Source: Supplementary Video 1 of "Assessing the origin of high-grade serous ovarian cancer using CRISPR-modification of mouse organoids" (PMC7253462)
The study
The authors grow organoids from mouse oviduct and from mouse ovarian surface epithelium, compare the two, and introduce cancer mutations into them with CRISPR-Cas9. The native oviduct epithelium is a single layer of secretory and ciliated cells. Oviductal organoids grow as hollow cysts with a single-layered wall, embedded in basement membrane extract.

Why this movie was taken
It is part of the characterisation of normal (unmutated) oviductal organoids, to look at the living epithelium at high speed. It is a single greyscale, transmitted-light-type view with no fluorescent marker described. The field shows part of one organoid; the curved band is presumably the organoid wall, with the lumen to its right and the outside to its left. In the text the movie is cited next to an experiment with the NOTCH pathway inhibitor DAPT; whether this organoid was treated is not stated. Frame interval, duration and scale are not given; about half of the 526 frames are repeats.

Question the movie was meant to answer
Is there any movement in or along the organoid wall, and if so, where and of what kind?

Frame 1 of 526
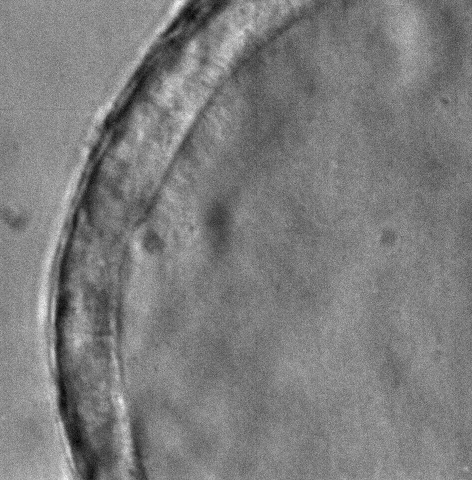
The oviduct organoid is a closed epithelial cyst, and this stretch of its wall is probably a single layer of polarised cells. Their basal side faces the surrounding matrix and their apical side faces the fluid-filled lumen. In the native oviduct, secretory cells release fluid and glycoproteins, while multiciliated cells each carry many motile cilia, whose dynein motors slide axonemal microtubules to bend them at several to tens of beats per second, moving fluid and helping transport the egg. NOTCH signalling generally restrains the multiciliated fate, which is why a DAPT experiment is relevant, though this organoid's treatment is unknown.

The epithelium looks intact here: the wall is continuous and granular with cytoplasm, with a sharp apical border along its upper stretch. Just beyond that border, a faint fringe of fine striations projects into the lumen, roughly perpendicular to the surface. These are probably cilia, making this stretch a candidate ciliated patch. Further down, the apical border shows no clear fringe, so those cells may be secretory, or their cilia may lie out of focus. Dark bodies in the lumen beside the fringe could be shed cells or secreted material, and might reveal any flow. A single frame cannot show beating; the coming frames test whether the fringe moves while the cell bodies stay still.

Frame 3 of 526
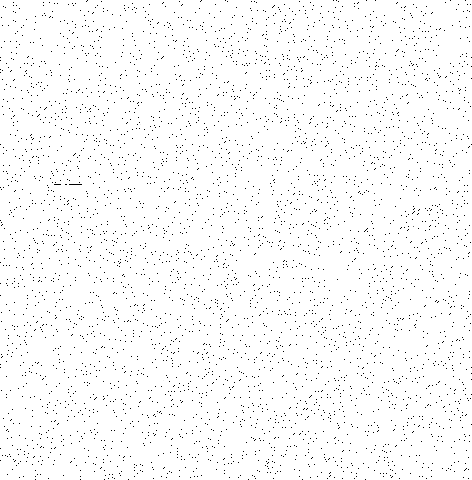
The organoid cannot be read at this moment, and nothing suggests that its epithelium changed. Wall, lumen and surrounding matrix all vanish together, leaving scattered dots with no relation to the tissue. No cell process could erase cells and cell-free matrix alike from one frame to the next, so this is a failed frame, not lysis or collapse of the cyst.

The readable frame just before it is no help for motion either. It is an exact copy of a frame that belongs elsewhere in the movie, so the different arrangement of its striations is not a change that happened between the first and second frames. It does show that the same apical border, cell layer and dark lumen bodies can carry a fringe in another posture, which is what cilia bending on anchored basal bodies would produce. Ciliary beating remains probable but unproven, and neither its rhythm nor any flow can be judged yet.

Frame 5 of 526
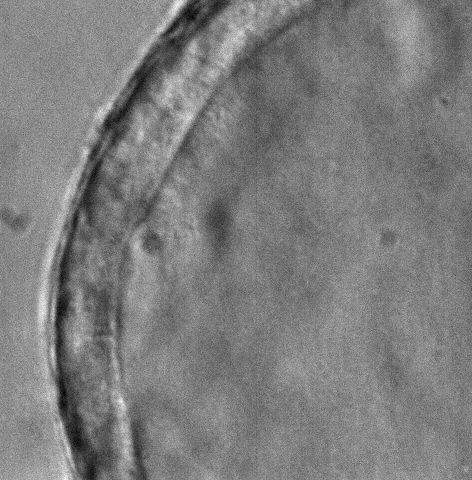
The organoid returns with its wall, apical border and lumen contents in place, confirming that the intervening blank was a failed frame. The fringe on the upper apical surface is what differs. Compared with the first frame, its striations are partly rearranged and now stand close to perpendicular to the border, while the border they rise from and the cytoplasm behind it keep their pattern. The resemblance is only partial after this short gap, so the shafts have moved a fraction of a swing rather than jumped to a new state.

Change confined to the fringe argues against drift, refocusing or muscle-like contraction of the wall, and strengthens the case for motile cilia. Dynein-driven bending would tilt the shafts and carry parts of them out of focus, while basal bodies stay anchored in the apical cortex. So short a stretch cannot give a beat direction or frequency.

The round body at the fringe's lower end and the other dark bodies have not visibly shifted, so no net flow is detectable yet; they may be attached, or the interval too short.

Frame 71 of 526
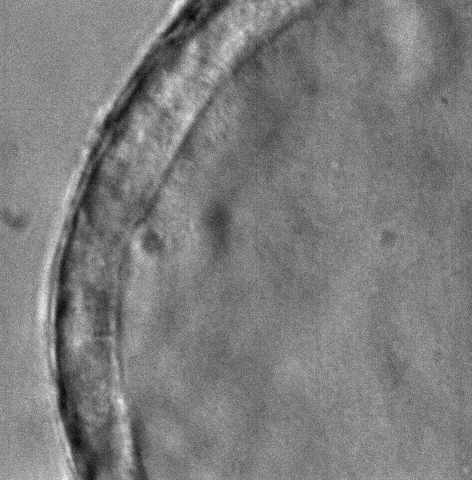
The multiciliated cells beat continuously and rhythmically along the upper apical surface. The shafts of the upper tuft sharpen, blur and return about twice in this interval, one cycle taking roughly 31 frames, while the apical border beneath holds its place. Growth or loss of cilia would leave a lasting change, and Brownian jitter would keep no period. Regular return fits cilia driven back and forth by ATP-powered dynein from anchored basal bodies.

The fringe forms two clear tufts with a weaker stretch between them, perhaps separate ciliated cells, and fainter moving striations lie beyond the upper tuft. The tufts are not always distinct at the same moment, so their beats may be out of phase. The lower wall shows no distinct shafts.

The round body at the foot of the lower tuft rocks back and forth along the wall by a little under a tenth of its diameter and returns each time. It is probably tethered and pushed by cilia or by the fluid they move. The beat's rate per second and its power stroke remain unresolved.

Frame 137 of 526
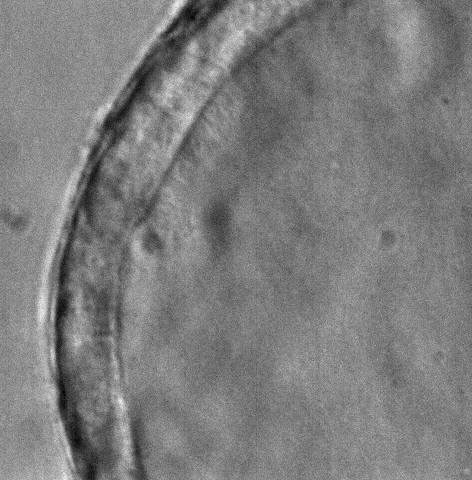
The ciliated cells keep beating, with no sign of a pause: the upper tuft completes about two more cycles at the same pace as before, yet the fringe stays about the same height and occupies the same stretch of apical surface. A fixed reach with changing posture is what shafts of constant length should show when they bend from anchored basal bodies.

The gap between the two tufts, a darker notch against the apical border, also stays put, so it is probably a real feature of the epithelium, such as a cell boundary or a sparsely ciliated cell, rather than a passing bend. At one moment the lower tuft shows clear oblique shafts while the upper is hazy; later the upper is the sharper one. This supports beating that is not locked in phase, though a travelling metachronal wave is not demonstrated.

The round body beside the lower tuft again swings a short way along the wall and back, and ends without net displacement. That fits a body held to the epithelium or in viscous secretion and shaken by the beat.

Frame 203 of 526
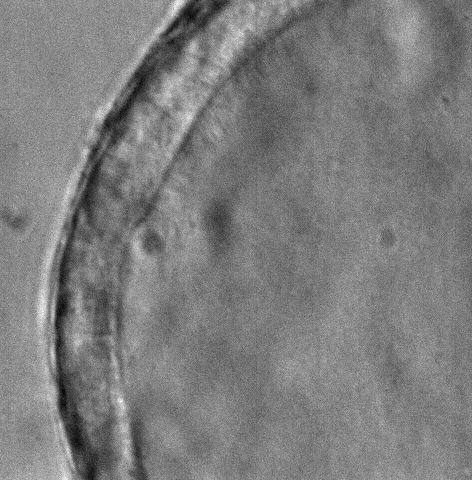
The multiciliated cells are still beating, and three stretches of the apical surface now stand out as active. Fine dark striations that project from the border above the upper tuft show most clearly in the current frame. They move throughout and return about every 40 frames, so a third, more weakly visible ciliated patch is likely; cilia swinging into view explain their changing clarity, since they would not grow this fast.

The upper tuft runs faster, about one cycle every 31 frames. Neighbouring patches therefore seem to keep their own rhythms and would not be expected to stay in phase. In the intact mouse oviduct, too, neighbouring ciliated areas beat at distinct frequencies (PMC4538602).

In the upper tuft, the shafts pass from clear oblique lines to finer parallel ones, then a few steep ones, then haze and short streaks, while the border and the notch below stay fixed.

The round body rocks in place, and small lumen specks have moved too little to judge a flow. A closed cyst has no outlet, so beating can at most stir or recirculate its fluid.

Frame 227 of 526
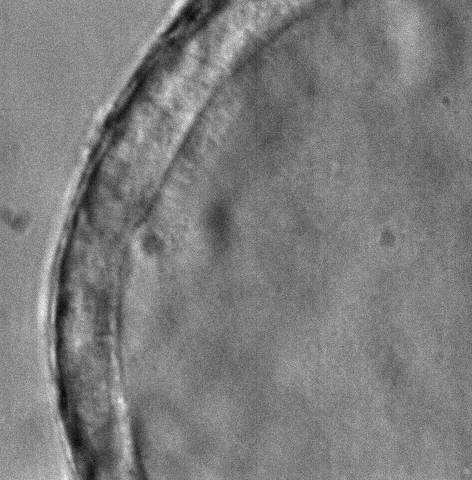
The ciliated cells keep beating at the same patches through slightly less than one upper-tuft cycle, and the third patch above the upper tuft moves with them. Its fine dark striations fade, thicken into a darker streak and reappear as separate lines, while the apical border beneath stays fixed. Cilia swinging in and out of focus probably explain this.

In the two main tufts, the shafts are at one moment distinct and parallel together, but at others only one tuft is clear. They therefore do not strictly alternate. That is expected if neighbouring cells beat at slightly different rates, so that they drift through coincidence and alternation in turn.

Fine streaks also swing right beside the round body at the foot of the lower tuft, and the body rocks with them along the wall by nearly a tenth of its diameter before returning. It is therefore within reach of the beat, probably attached or tethered rather than lying well clear of it. The lower wall remains without distinct beating shafts.

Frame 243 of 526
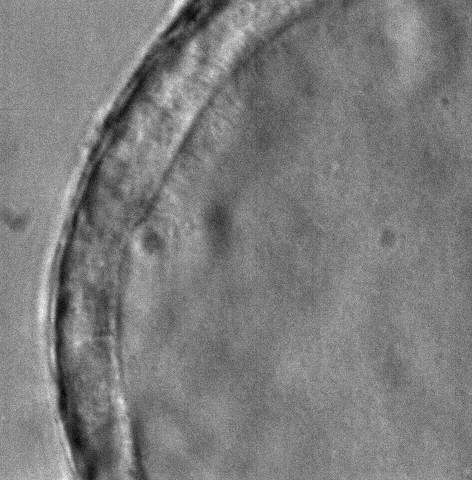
The multiciliated cells keep beating in place, and the reach of their fringe helps identify it. When the shafts are clearest, midway through this interval, they stand long and nearly parallel in the upper tuft, extending roughly half the height of the cells beneath. Microvilli are typically only about a micrometre long and do not actively beat, so shafts of this relative length that keep changing posture fit motile cilia far better.

Before and after that moment, the same tuft shows shorter, broken streaks, as expected if the cilia bend partly out of the focal plane. The interval covers only about half a cycle of this tuft, so these postures belong to one swing. The lower tuft also rearranges, and striations in the third area remain faintly visible.

The cytoplasmic granules of the wall keep the same sharpness, so refocusing does not explain the change in the shafts. The round body rocks along the wall by about a tenth of its diameter, while the larger lumen bodies show no net shift in so short a time.

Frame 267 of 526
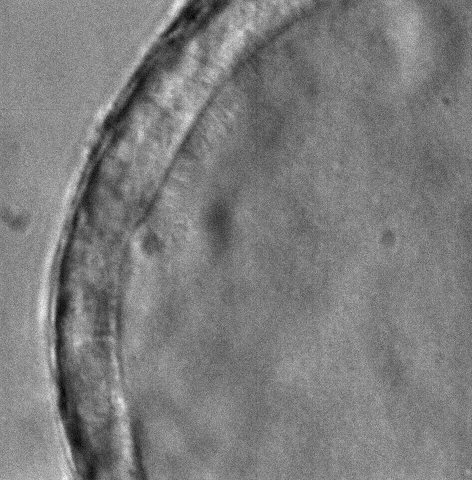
The multiciliated cells keep beating, and the cilia within a tuft look better coordinated than those in neighbouring tufts. In the upper tuft, the shafts are first strongly tilted toward the lower tuft, roughly 40 degrees from the perpendicular, fade, and then return as distinct lines that stand up to about 20 degrees by the current frame. They straighten but do not pass the perpendicular as a group. The lower tuft's shafts meanwhile stand close to perpendicular to the same nearly straight border. Wall curvature is therefore unlikely to explain the different tilts.

In other multiciliated epithelia, the direction of beating is aligned within each cell (PMC9680496), and cytoskeletal and fluid coupling help neighbouring cilia move together; similar coupling probably acts here. The changing tilt shows that at least part of the swing runs along the wall, but power and recovery strokes cannot be distinguished.

The third area briefly shows dark striations again. The round body rocks and returns, giving no sign of net transport of that body.

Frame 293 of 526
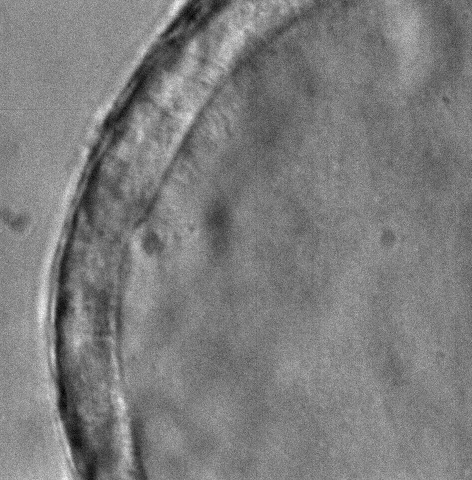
The multiciliated cells keep beating through most of one cycle of the upper tuft, with a back-and-forth swing that has a component along the wall. Its shafts start about 20 degrees from the perpendicular, stand out as long parallel lines tilted toward the lower tuft, shorten into broken streaks at a steeper tilt, and end as short lines still leaning the same way. The lean deepens and relaxes; it does not reverse. Neighbouring shafts largely share each tilt, as expected if their basal bodies are similarly oriented, but no power stroke can be identified.

The lower tuft also alternates between distinct shafts and haze, and faint striations come and go in the third area, while the apical border stays fixed.

The lumen fluid now shows a slow drift. Since the start, small specks opposite the upper tuft have crept away from the wall by a few hundredths of the fringe height, while the wall and the debris outside have not. That is too slow to see between neighbouring frames, so the net flow at this distance is weak.

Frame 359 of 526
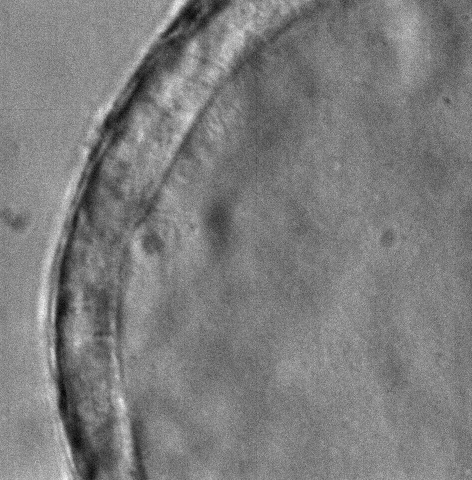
The multiciliated cells keep beating without visible decline, so dynein in the cilia presumably still has ATP and these cells remain healthy over the sampled period. The upper tuft completes about two more cycles at its usual pace, passing from short, tilted shafts to longer parallel ones, to haze, and back to distinct lines tilted toward the lower tuft. In the current frame some streaks look kinked, as cilia caught mid-bend or overlapping at different depths would, yet the tuft as a whole keeps its lean.

The third area shows its clearest row of fine striations midway through the interval, while the lower tuft is hazy, and then fades again, with no fixed phase relation to the others.

The whole wall also rocks by a minute amount, well under a hundredth of its thickness, about once every 43 frames. Its basal and apical sides move together, so it neither contracts nor thickens, and debris outside stays still, which argues against stage vibration. Cilia outside the focal plane may push it. The round body keeps rocking along the wall without leaving it.

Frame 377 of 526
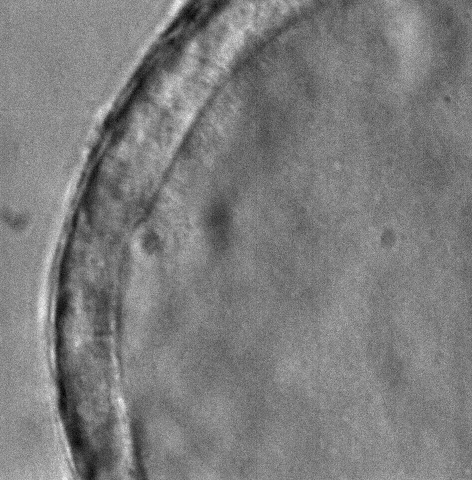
The multiciliated cells keep beating, and over about six tenths of a cycle the upper tuft passes from kinked, high-contrast streaks to a clear row and back. Its streaks soften, then fine oblique shafts appear and lengthen over successive frames into a nearly parallel row, before breaking into short, hazy texture. This sequence favours cilia caught mid-bend or overlapping at different depths over any lasting loss of alignment, and probably reflects similarly oriented basal bodies in the apical cortex.

The ordered build-up belongs to a single stroke: each frame closely resembles the next, and the cycle takes about 31 frames, so it is not a fast beat disguised by slow sampling. Which part is the power stroke still cannot be read, because the shafts also leave the focal plane.

The lower tuft shows fine short shafts now, while the upper is hazy, again without locked phase. The apical border and notch hold still, the round body rocks slightly, and net movement of the lumen fluid is too small to see in so short a time.

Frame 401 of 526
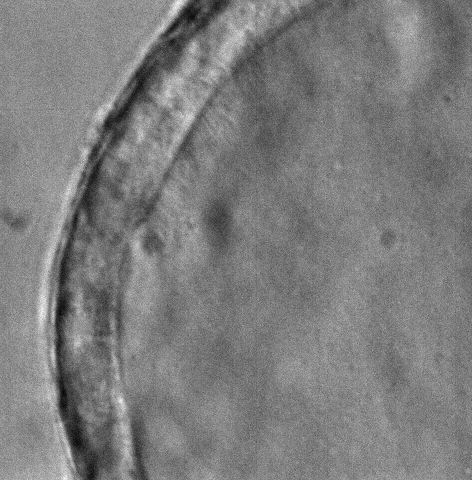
The multiciliated cells keep beating, and the upper tuft moves from haze to a clearer row within one cycle. Its short, hazy streaks sharpen into separate tilted shafts, thin to a few isolated lines, and end as a fine, nearly parallel row leaning slightly toward the lower tuft. The tuft returns to similar postures about every 31 frames. Such regular return suggests a repeated stroke set by the axoneme and by similarly oriented basal bodies, whereas passive jostling would scatter the tilts.

The lower tuft sharpens briefly just before the end, then softens into fine striations while the upper row becomes clear. Its own cycle is slower, about 33 to 38 frames, so the two patches cannot hold a fixed phase for long.

The lower wall still shows no distinct shafts. Just beyond the round body, however, the lumen edge flickers as a blurred zone with its own rhythm, about every 27 frames, so out-of-focus cilia there are likely. Further down the wall this fades, which fits a mosaic of ciliated and probably secretory cells. The round body rocks in place.

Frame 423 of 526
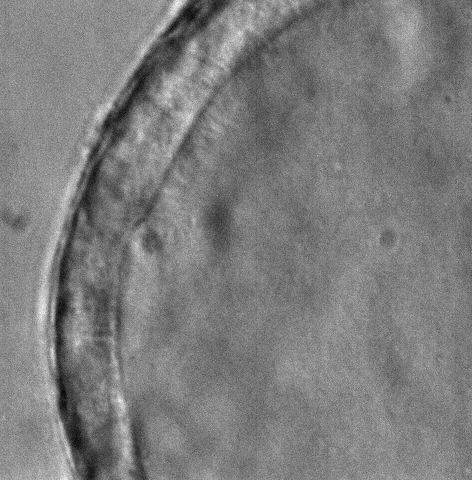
The multiciliated cells keep beating, and in the upper tuft several cilia probably bend together for a moment. The nearly parallel row tilts further toward the lower tuft, fades to haze, then returns as slightly curved shafts. One steep, bright streak next appears mid-tuft, strengthens over a few frames, and by the current frame has shrunk to a short, weaker patch beside shafts that stand closer to perpendicular. Overlapping cilia lined up in focus would refract light as one bundle, which could explain the streak. The same spot has brightened more weakly once in each earlier beat, so a strand of mucus swept through is unlikely.

The curved shafts support active bending along the axoneme rather than stiff rods pivoting at their bases, though overlap could mimic curvature.

The lower tuft also changes from fine texture to short, arched streaks near the round body. That body swings along the wall by about a tenth of its diameter, as before, while the apical border stays in place.

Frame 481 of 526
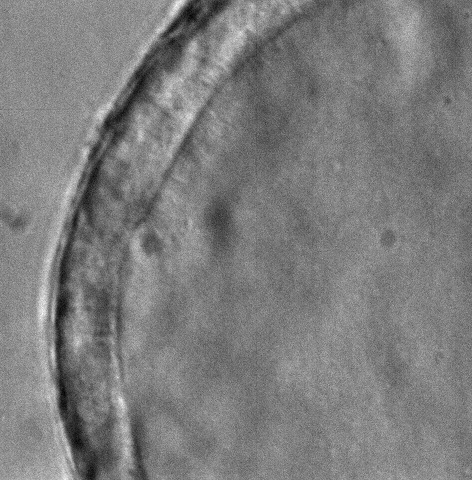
The multiciliated cells go on beating, and the upper tuft runs through nearly two more cycles from haze to order and back. Its shafts blur into a faint, fine texture, re-emerge as separate tilted lines, lengthen into the familiar nearly parallel row leaning toward the lower tuft, then dissolve into haze and short streaks. The bright mid-tuft streak comes back in shorter, weaker form when the cycle returns to the same stage, near frame 457. That fits a recurring overlap of cilia at one phase of the stroke and not a strand of mucus lodged in the tuft.

The third area shows dark striations again, this time while the upper tuft's row is clear, and both then fade. Because the third area cycles about every 40 frames and the upper tuft about every 31, such coincidences must come and go by chance, and no coupling need be assumed. The lower tuft shifts between fine striations and soft texture.

The apical border and the notch hold still, and the round body keeps rocking in place. Lumen specks opposite the upper tuft continue their slow creep.

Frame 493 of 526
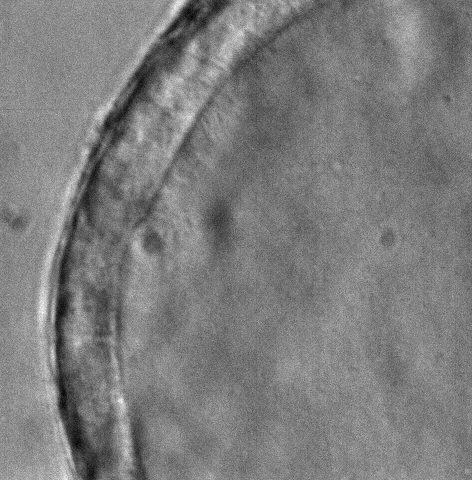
The multiciliated cells keep beating, and this short interval catches about four tenths of one cycle in the upper tuft. A few shafts start sharp and steep, partly along the wall, then soften into short streaks, and finally sharpen again into a row of separate lines, with some fanning apart. The tuft leans toward the lower tuft throughout, by about 20 to 30 degrees, so what changes is mainly the clarity and spacing of the shafts, not the side to which they lean. The fanning probably reflects cilia at different stages of bending, or overlapping at different depths.

The third area's striations are distinct again now, together with the upper tuft's shafts. With unequal cycle lengths in the two patches, this says nothing about coupling. The lower tuft changes only subtly.

The round body swings along the wall again, driven most likely by the cilia and fluid beside it. No net displacement of it or of the lumen specks could be seen over so little of a beat.

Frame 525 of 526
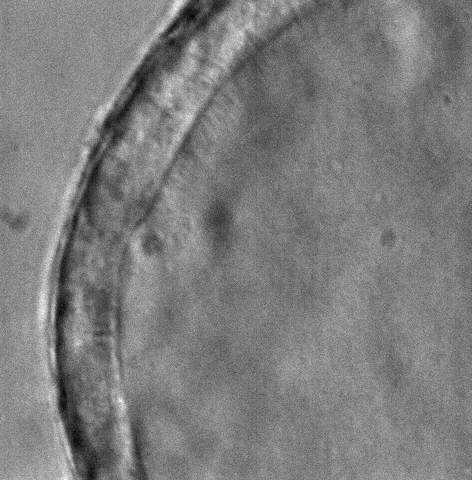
The multiciliated cells are still beating when the movie ends. In this last cycle the upper tuft moves from mixed tilts to fine parallel shafts tilted toward the lower tuft, through steeper, hazier streaks, to a clear row again, and finally to shorter streaks that keep the same lean. The lower tuft's shafts clear along with the upper row early on but stay soft when that row returns. Dark striations recur in the third area.

Active movement in this organoid is therefore concentrated in the apical, lumen-facing fringe, best explained by dynein-driven cilia on differentiated multiciliated cells. Cell bodies and apical border show no contraction or migration, but the beat moves what lies around them: the round body rocks along the wall, and fine specks opposite the upper tuft have crept into the lumen along a curved path, by less than a tenth of the fringe height over about 17 beats. Fluid is thus transported, slowly. The rate per second and the power stroke remain unmeasured, and without a comparison organoid the movie cannot show whether NOTCH inhibition affected the number of ciliated cells.

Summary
This stretch of oviduct organoid is a continuous epithelium whose apical side faces a closed, fluid-filled lumen. Its multiciliated cells probably drive cilia by ATP-powered dynein, bending each shaft from a basal body anchored in the apical cortex. No time scale is given, so times are frame numbers.

In frame 1 a fringe of fine shafts already projects from the upper apical border. Frame 2 is a copy of frame 284 and frame 3 is a failed frame, so neither counts as a change in time. The fringe forms an upper and a lower tuft, separated by a notch that persists, and a fainter third patch beyond the upper tuft that is active throughout. The upper tuft beats about every 31 frames, close to 17 cycles, without slowing. The lower tuft takes about 33 to 38 frames and the third patch about 40. The upper tuft always leans toward the lower tuft, by about 11 to 43 degrees, and each beat deepens and relaxes this lean. The fringe keeps its reach and position, as expected for bending and not growing cilia.

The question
Yes, there is movement along the wall. It is rhythmic, in-place bending of a fringe on the upper, lumen-facing surface, best explained by beating motile cilia. Frames 255 and 267 show the upper tuft strongly tilted and then more upright above the same apical border. The beat also rocks the round body at the foot of the fringe by about a tenth of its diameter, and fine lumen specks creep slowly along a curved path. The wall neither contracts nor loses its place; it only rocks as a whole by a minute amount, about every 43 frames.

The movie answers clearly where movement occurs, and fairly clearly what kind it is, although no marker confirms cilia. Rhythm is measurable in frames but not per second, the power stroke cannot be assigned, and no effect of DAPT can be judged.

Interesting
1. Distinct shafts stop near the round body, where the wall below looks somewhat thinner, but a blurred flicker continues just beyond it about every 27 frames. Out-of-focus cilia there are likely, so the boundary between ciliated and secretory cells may lie further down. Confidence is moderate for the flicker, low for its source and for the body being a shed cell. Staining acetylated tubulin, PAX8 and cleaved caspase-3 through the full depth would test this.

2. Neighbouring patches beat at different rates, so their lack of a fixed phase reflects unequal rhythms. Patches with distinct frequencies are also seen in the mouse oviduct in vivo (PMC4538602). Within the upper tuft the shared lean suggests aligned basal bodies, as is usual within one multiciliated cell (PMC9680496). Confidence is high for the different rates, moderate for alignment. Imaging with known timing, plus basal-foot orientation by electron microscopy, would test this.

3. Specks opposite the upper tuft drift away from the wall and curve along the lumen by about 2 to 3 pixels over the movie, while the wall and outside debris move less than a tenth of a pixel. If the fringe is 5 to 10 µm tall (PMC4538602), that is under 1 µm in 17 beats, a weak recirculating flow. One distant speck also rocks about every 24 frames, matching none of the patches in focus, so unseen cilia probably act too. Confidence is moderate, as nothing shows which cilia drive the flow. Injected beads, tracked before and after the cilia are stopped, would test it.

